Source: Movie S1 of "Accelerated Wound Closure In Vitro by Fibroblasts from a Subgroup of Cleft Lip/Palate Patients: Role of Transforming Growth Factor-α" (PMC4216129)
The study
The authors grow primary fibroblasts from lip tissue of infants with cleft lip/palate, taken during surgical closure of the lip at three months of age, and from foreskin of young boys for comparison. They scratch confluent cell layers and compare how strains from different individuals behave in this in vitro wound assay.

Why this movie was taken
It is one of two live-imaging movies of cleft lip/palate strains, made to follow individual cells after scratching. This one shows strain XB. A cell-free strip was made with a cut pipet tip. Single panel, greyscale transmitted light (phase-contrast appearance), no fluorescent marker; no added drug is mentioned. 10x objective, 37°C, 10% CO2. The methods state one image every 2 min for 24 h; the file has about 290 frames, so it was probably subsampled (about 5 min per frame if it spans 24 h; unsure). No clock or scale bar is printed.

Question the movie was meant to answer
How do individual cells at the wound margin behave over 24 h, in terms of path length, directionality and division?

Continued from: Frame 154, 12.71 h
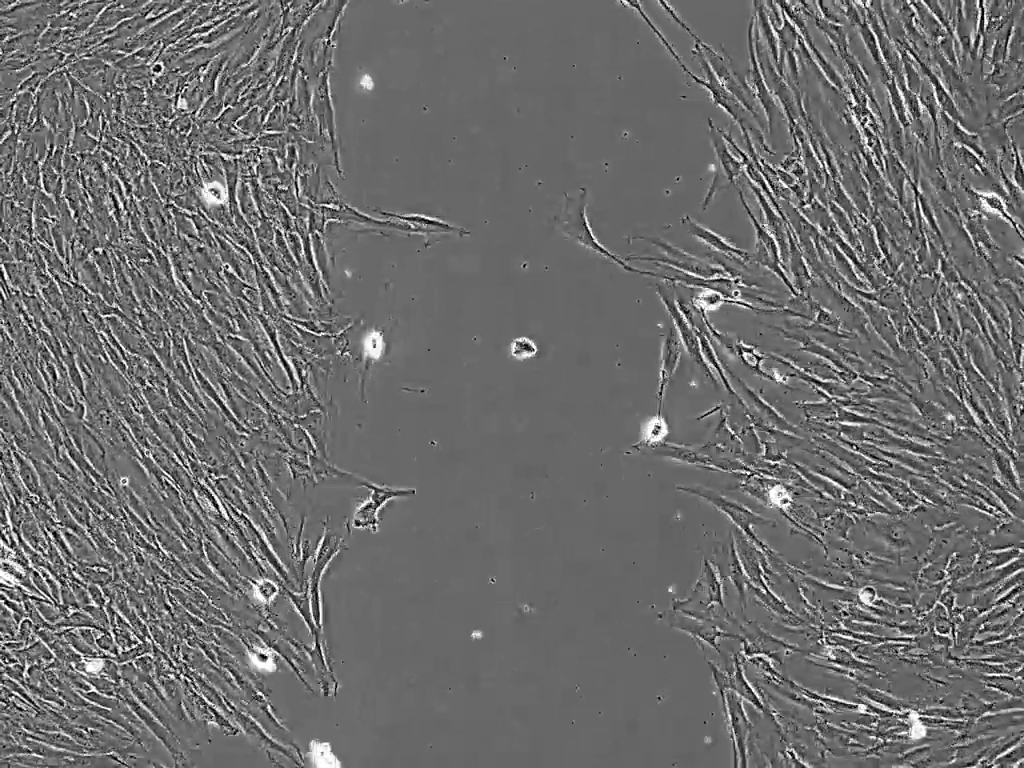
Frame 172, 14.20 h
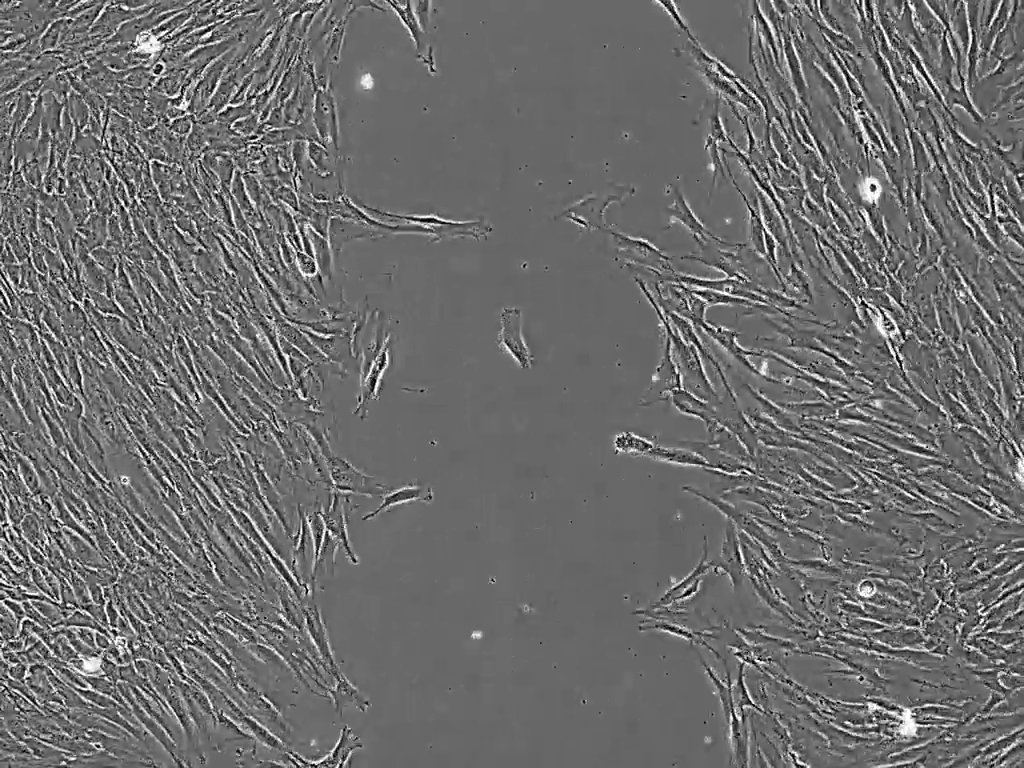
Front fibroblasts are recovering from contraction or division, and closure resumes unevenly. The looser sheet's branched cell divides: it is a pair by 12.96 h, and by 13.20 h the daughters respread apart while still joined. One then fans beside the margin; the other probably forms the outward spindle along a neighbouring process, so division splits rather than repeats the mother's direction.

The escaped cell respreads by 13.20–13.70 h as a single cell, with little net gain. That fits an interphase cell rounded by partial loss of adhesion, which can by itself trigger cortical contraction (PMC10165398). The companion's daughters flatten only at 14.03–14.20 h, as parallel spindles. They had separated about 35 min after rounding, so the delay of more than two hours lies in readhesion rather than in mitosis itself.

The looser sheet's leading spindle shortens its tail and separates from its follower by 13.95 h, then widens as the follower catches up. The opposing spindle creeps outward, narrowing the gap between them without contact. Margin divisions also finish quickly, with one edge cell paired at 13.45 h and elongated by 13.70 h.

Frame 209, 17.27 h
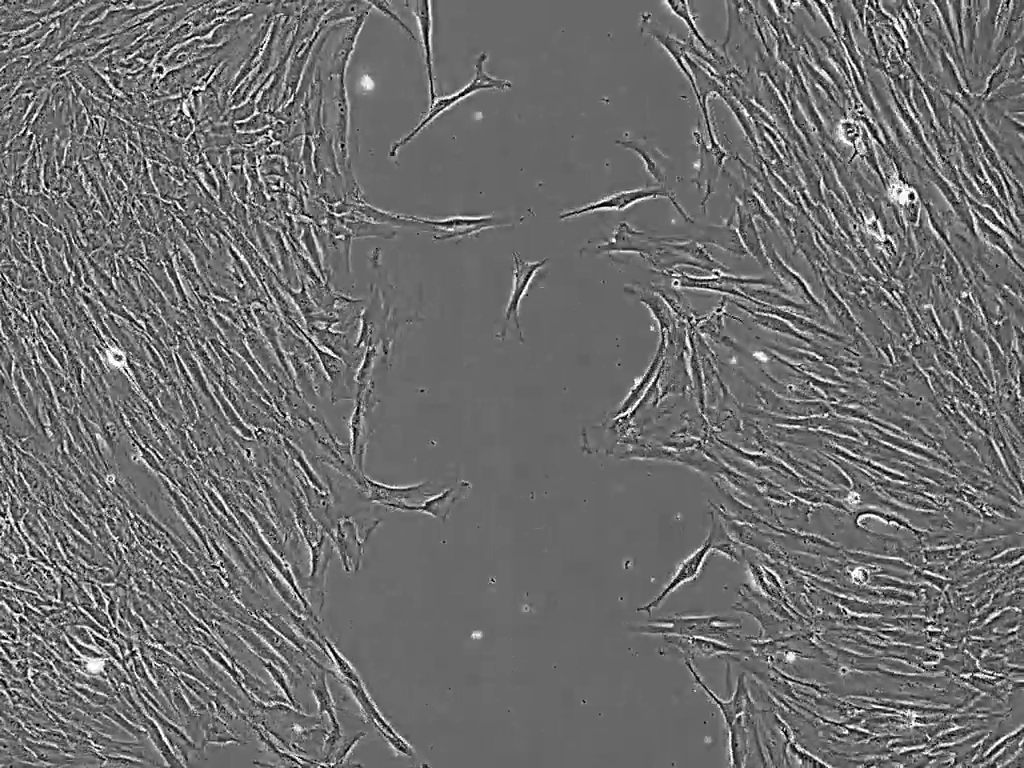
Front fibroblasts now nearly span the strip at one level, while others spend their movement travelling along it. The opposing leading spindles come within a short distance of each other: the denser sheet's creeps outward, while the looser sheet's slims and elongates with little gain at its tip. The escaped cell crawls along the strip toward them on a lengthening tail until that tail lets go at 15.70 h and the body contracts. It respreads there, becomes three-armed by 16.19 h and turns back as a spindle. Protrusion probably shifted to a new front; contact inhibition is possible, but no contact is clear. Since about 12.4 h it has gained nothing across the strip, so path length exceeds progress in closure.

Higher on the denser side, a leader moves beyond a long follower and spreads obliquely; the companion's daughters stretch along the edge to the straightened cell's progeny. In the looser sheet, the presumed daughter spindle broadens into a fan, and neighbours form a concave edge, probably under tension.

Two edge cells of the looser sheet divide in turn, paired by 15.94 and 16.78 h, and each starts flattening within about 20 minutes. Those rounding this late may include cells that were in G1 at scratching.

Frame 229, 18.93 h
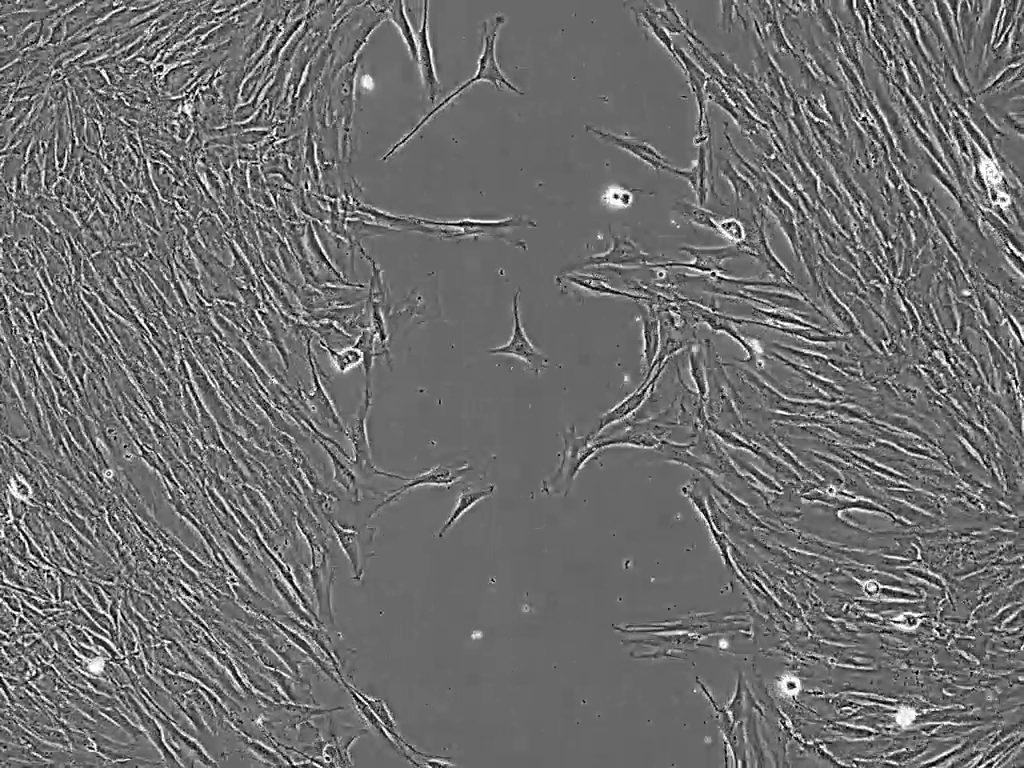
Mitosis again pulls leaders out of the front, but neighbours now compensate. The looser sheet's leading spindle brightens by 17.52 h, is round by 17.69 h, and shows two dark centres at 18.77–18.93 h. It has therefore probably divided, though the daughters have not respread after more than an hour. Beside it, spindles lengthen outward and nearly restore the narrow approach to the opposing leader, whose tip gains little.

Lower in the looser sheet, an outward spindle rounds by 17.52 h, has two dark centres by 18.19 h and flattens along the edge by 18.35 h. This division is much faster, but the bay the cell had crossed reopens. Newly rounded cells appear in both margins by 18.69 h.

Other fibroblasts keep crawling. The looser sheet's concave edge sends a broad fan forward, and one cell separates from the denser sheet's lower outgrowth. The escaped cell becomes three-armed again, moving slightly along the strip; competing protrusions probably limit its progress. The upper leader draws its body away from its follower but keeps a long rear arm lying beside the follower's tip, so it stretches more than it advances.

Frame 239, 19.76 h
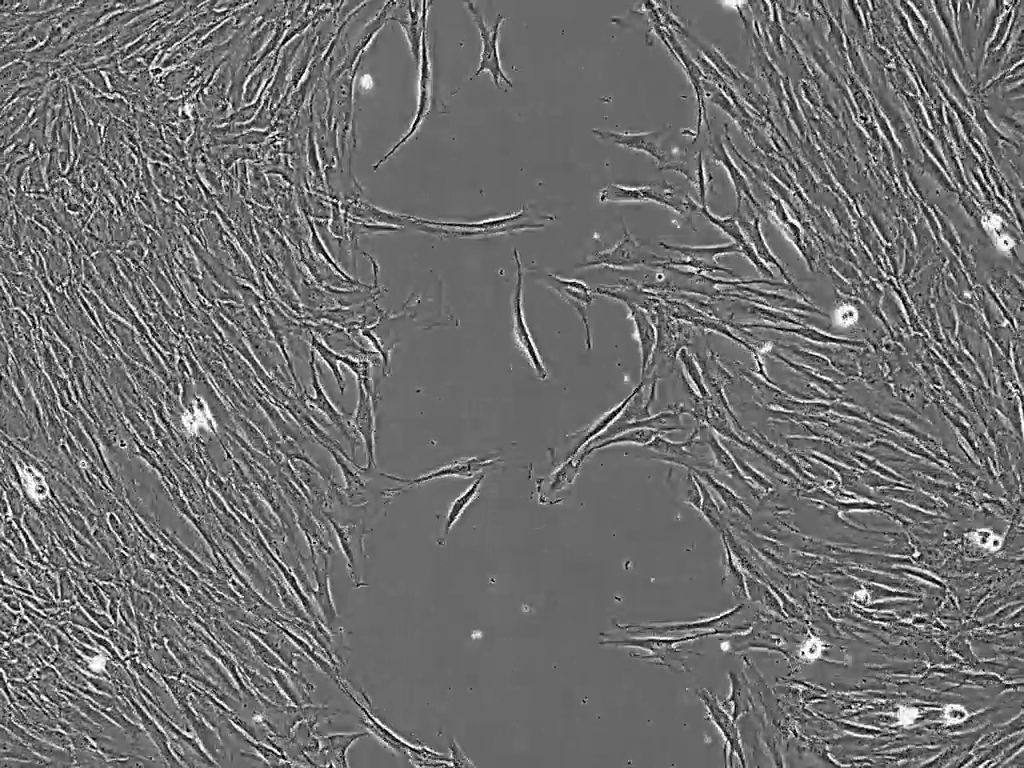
Mitosis is again returning cells to the front, fastest where they lie among neighbours. The looser sheet's leading spindle starts to spread by 19.10 h and is flat and outward-pointing by 19.35 h, about an hour and three quarters after it rounded. A margin cell on each side pairs by 19.10 h and respreads by 19.35 h. Just behind the looser margin, one fibroblast rounds by 19.35 h, pairs by 19.52 h and flattens by 19.76 h. Its neighbour stays round with a dark central bar, probably aligned chromosomes at metaphase.

Interphase fronts still close the gap. The opposing spindle creeps forward, and the concave edge's fan nearly meets the denser sheet's lower outgrowth. The escaped cell resolves three arms into one long spindle by 19.10 h, but lies along the strip, near a newly branching looser-sheet cell without clear contact.

The upper leader loses its long rear arm by 19.52 h and becomes compact. Its follower, which touched that arm, then stretches along the same line, perhaps guided by the adherent remnant.

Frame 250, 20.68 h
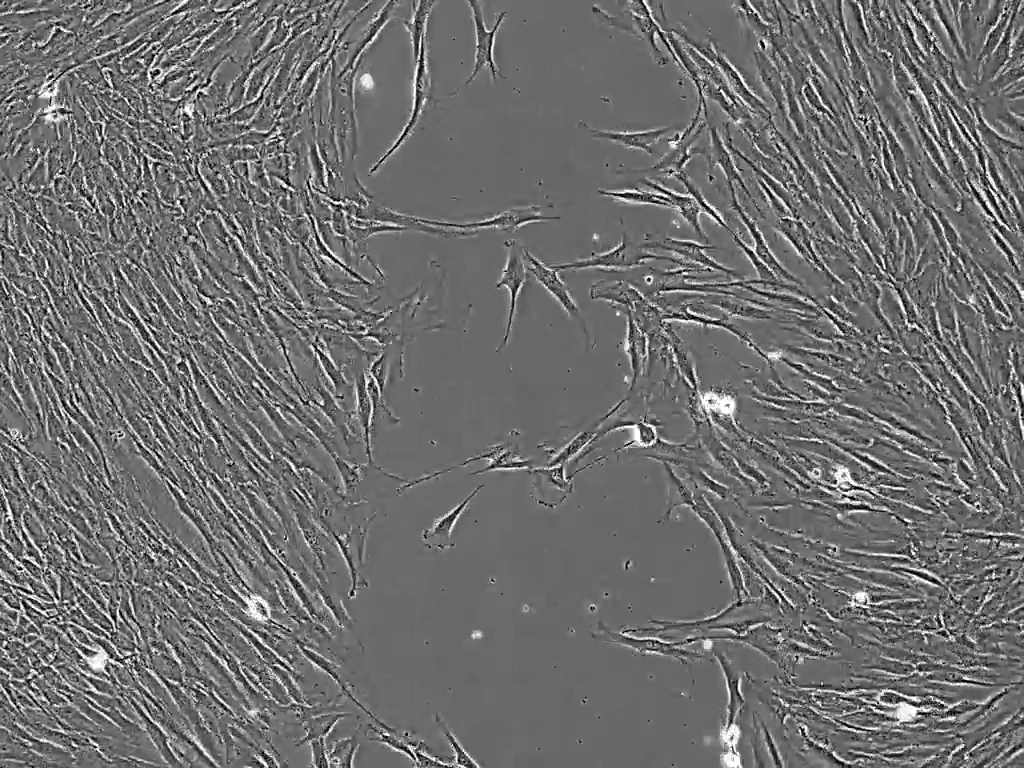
Fibroblasts from the two sheets now appear to bridge the strip. The denser sheet's lower outgrowth draws its body forward on a thinning tail, and its front meets the looser sheet's fan by 20.68 h; whether they adhere is unclear. Just behind that fan, one cell suddenly rounds, probably entering mitosis, which may weaken the bridge. The cell that left the outgrowth widens a front facing away from it.

The escaped cell reverses again. Its lower end retracts sharply by 19.93 h, then it re-extends with its body near the opposite end. It never pairs, so this fits Rho-driven contraction and adhesion release better than mitosis. Its tip now touches or nearly touches the formerly branched looser-sheet cell, now a free spindle.

Division stays fast in the looser sheet: one round cell pairs by 19.93 h and flattens by 20.10 h, fitting the metaphase reading. Another, near the margin, contracts from a spindle at 20.26 h into a pair by 20.68 h. The upper opposing leaders gain little.

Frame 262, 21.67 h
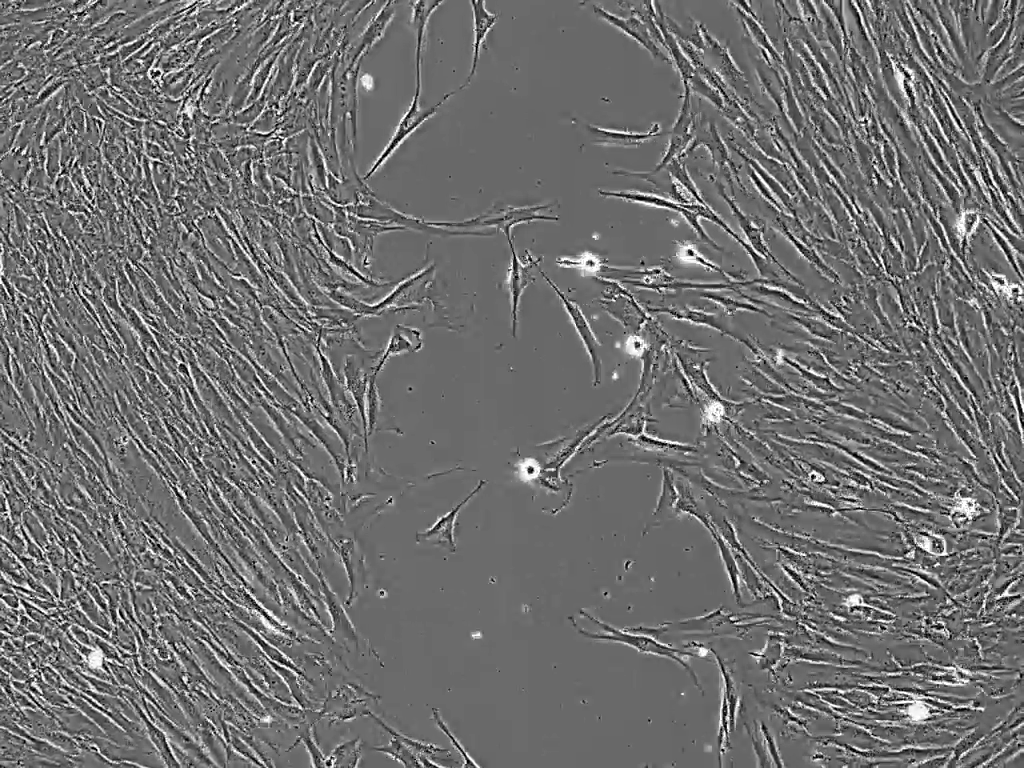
Mitosis breaks the bridge between the sheets within an hour. The denser sheet's bridging fibroblast stays stretched until 21.18 h, then is round by 21.34 h, its body drawn toward the looser sheet's fan while part of its tail stays on the substrate. Mitotic entry is likely, though division is not yet visible, and the tail remnant could guide respreading. The round cell behind the fan does divide: it is two-lobed by 21.01 h and flat by 21.34 h.

In the looser sheet, four cells at or near the upper front round between 21.34 and 21.67 h, including an outward spindle that leaves retraction fibres. Deeper, one cell rounds by 21.01 h, pairs by 21.34 h and flattens by 21.51 h. Such late mitoses could include cells that re-entered the cycle after scratching, but nothing here shows that.

The escaped cell straightens and reaches back to the denser sheet's leading spindle, while the looser-sheet spindle it neared crawls away along the strip, possibly through contact inhibition. The upper follower sends an arm to its leader's tail, restoring their link.

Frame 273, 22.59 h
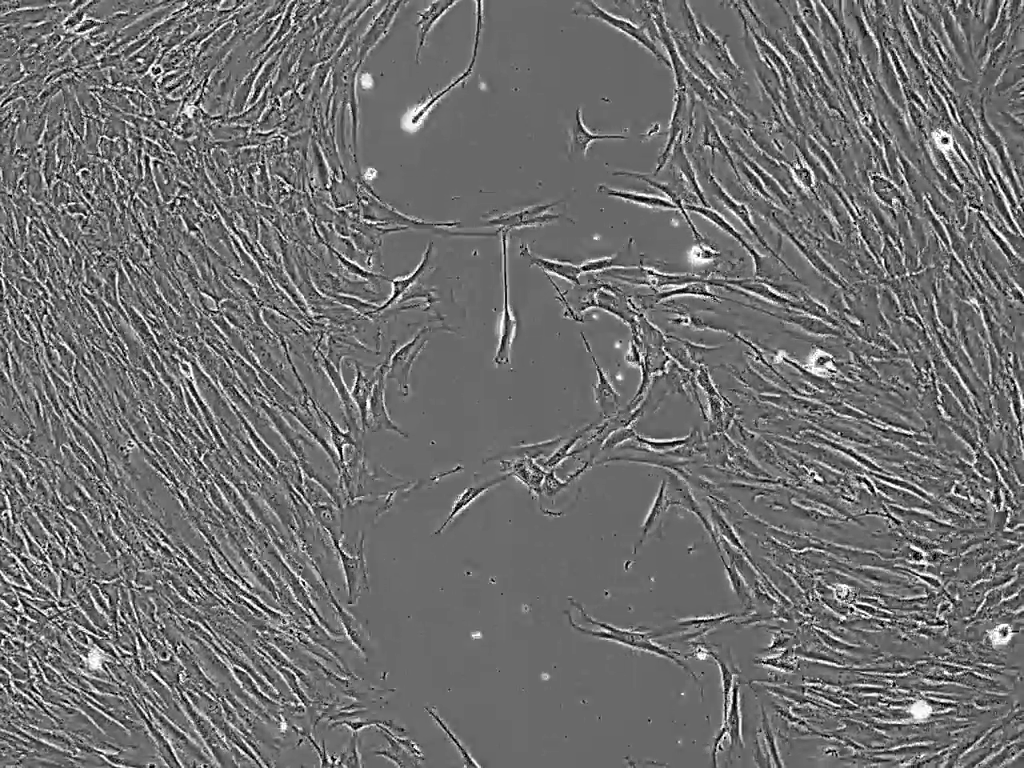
Mitosis, having broken the bridge, now supplies the cells that rebuild it. The rounded bridging fibroblast enlarges by 21.84 h, looks two-lobed by 22.01 h and has flattened by 22.42–22.59 h, confirming division. Its probable daughters reach back toward the denser sheet, near the remaining tail, while the cell that left the outgrowth turns into a spindle and touches them. The free looser-sheet spindle joins the fan from the other side.

The four rounded upper-front cells mostly finish too: one is paired by 21.84 h and flat by 22.09 h, the outward spindle divides and re-extends along its old line by 22.26 h, a third flattens by 22.59 h, and the last, lobed from 22.26 h, is still refractile. Local numbers rise, with only brief pauses.

The escaped cell reverses again, crawling along the strip on a thin tail anchored at the opposing leader. The upper follower, whose body has shifted down the line of its leader's old arm, abruptly recoils between 22.51 and 22.59 h. It brightens on the strand that joins it to its leader's tail; mitotic entry or simple front release are both possible.

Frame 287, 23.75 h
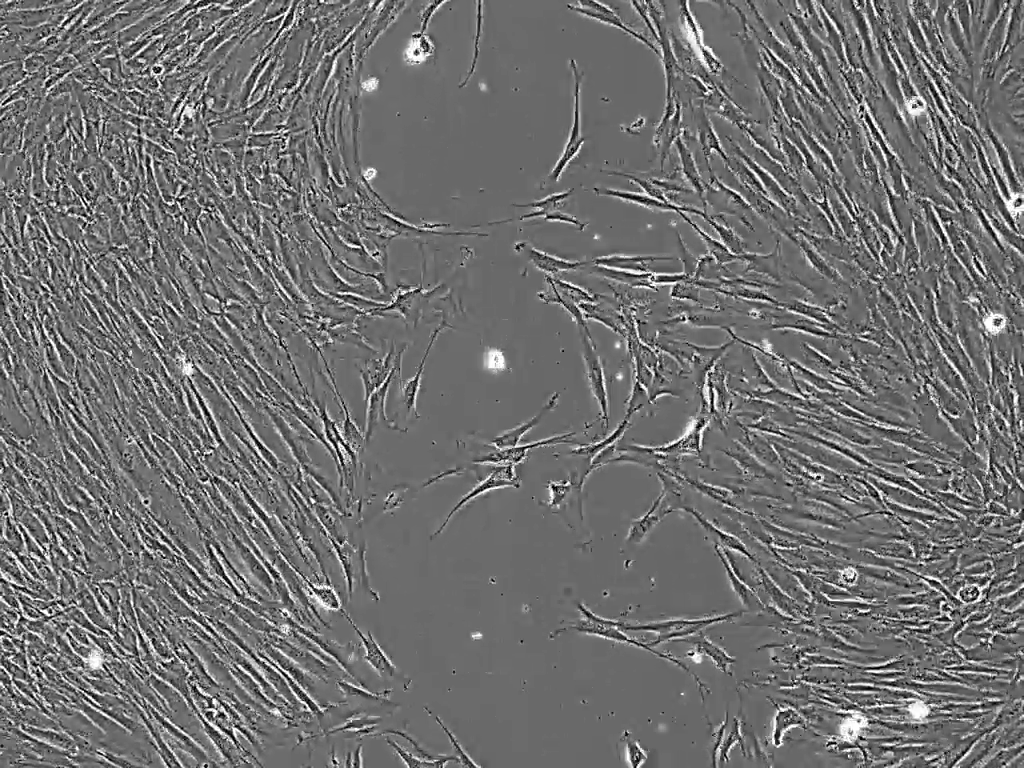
The escaped fibroblast probably enters mitosis at last, releasing its adhesions as it goes. Its anchoring tail vanishes by 22.75 h, and by 23.00 h it is a sphere with a dark centre, possibly condensed chromosomes. It turns abruptly two-lobed at 23.42 h, with paired dark spots at 23.58–23.67 h, so division is likely although the halves still overlap. Its earlier contractions, by contrast, never gave a bright sphere. The upper follower is a sphere with a dark centre by 22.67 h and loses that centre by 23.09 h. Two bodies begin to show at 23.67–23.75 h, favouring mitosis over simple front release.

In the looser sheet, division stays fast: a cell beside the bay at its margin rounds by 23.17 h, becomes lobed by 23.58 h and is flattening by 23.75 h. Deeper cells do likewise.

The clustered bridge cells resolve into separate spindles, leaving a loose, nearly continuous chain; firm adhesion is not evident. The opposing leading spindles remain almost tip to tip. Near 24 h, wide bare areas persist, so repeated turning and mitotic pauses have produced local links rather than closure.

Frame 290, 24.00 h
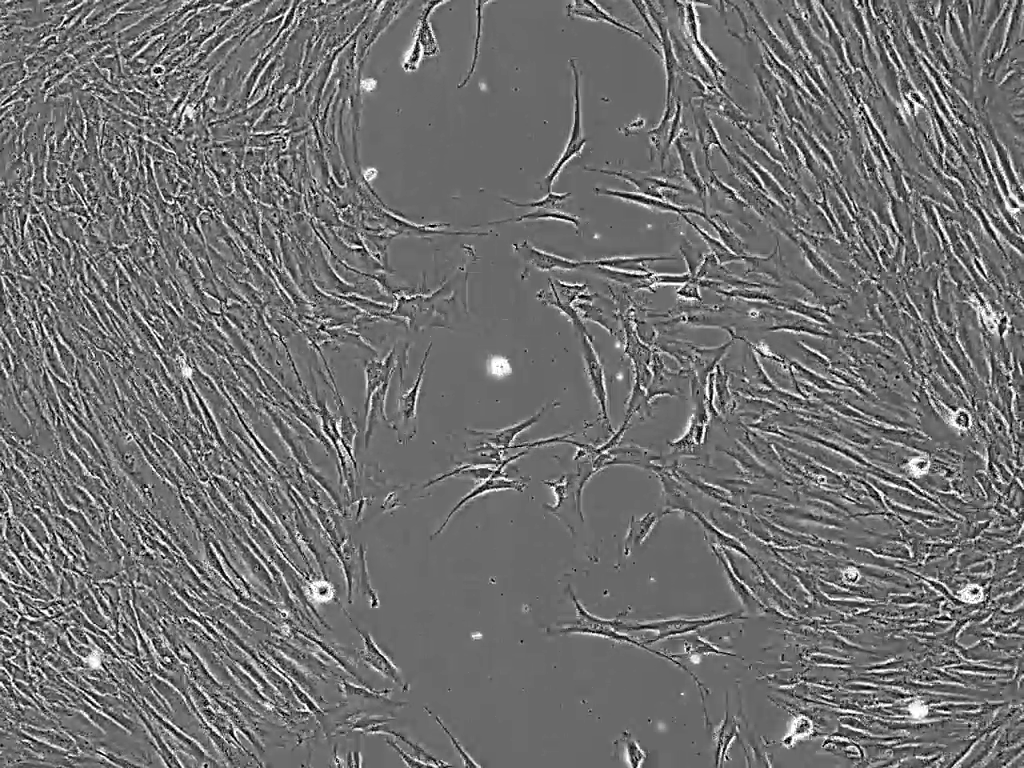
At the end of the day the layer is still dividing, and the strip stays open, with a little over 40% of its bare area left. In the looser sheet, several refractile cells leave mitosis within 15 minutes. One deep cell, spherical with a dark centre at 23.83 h, becomes irregular by 23.92 h and is flattening by 24.00 h. Others round up close by from 23.92 h, and a cell just behind the denser margin becomes a sphere, so mitotic entry probably continues in both sheets.

The upper follower resolves into two cells by 23.83 h: one flattens against a thin process reaching from the sheet, while the other lengthens beside it. Division is therefore established, more than an hour after rounding. The escaped cell is still refractile and has shifted slightly. Its probable daughters overlap and have not respread; detachment is not excluded.

The bridge persists as overlapping spindles, and the opposing leaders hold their near-contact. Over 24 h, individual fibroblasts crawled far but often turned or paused, so path length exceeded closure, while division repeatedly returned cells to the front.

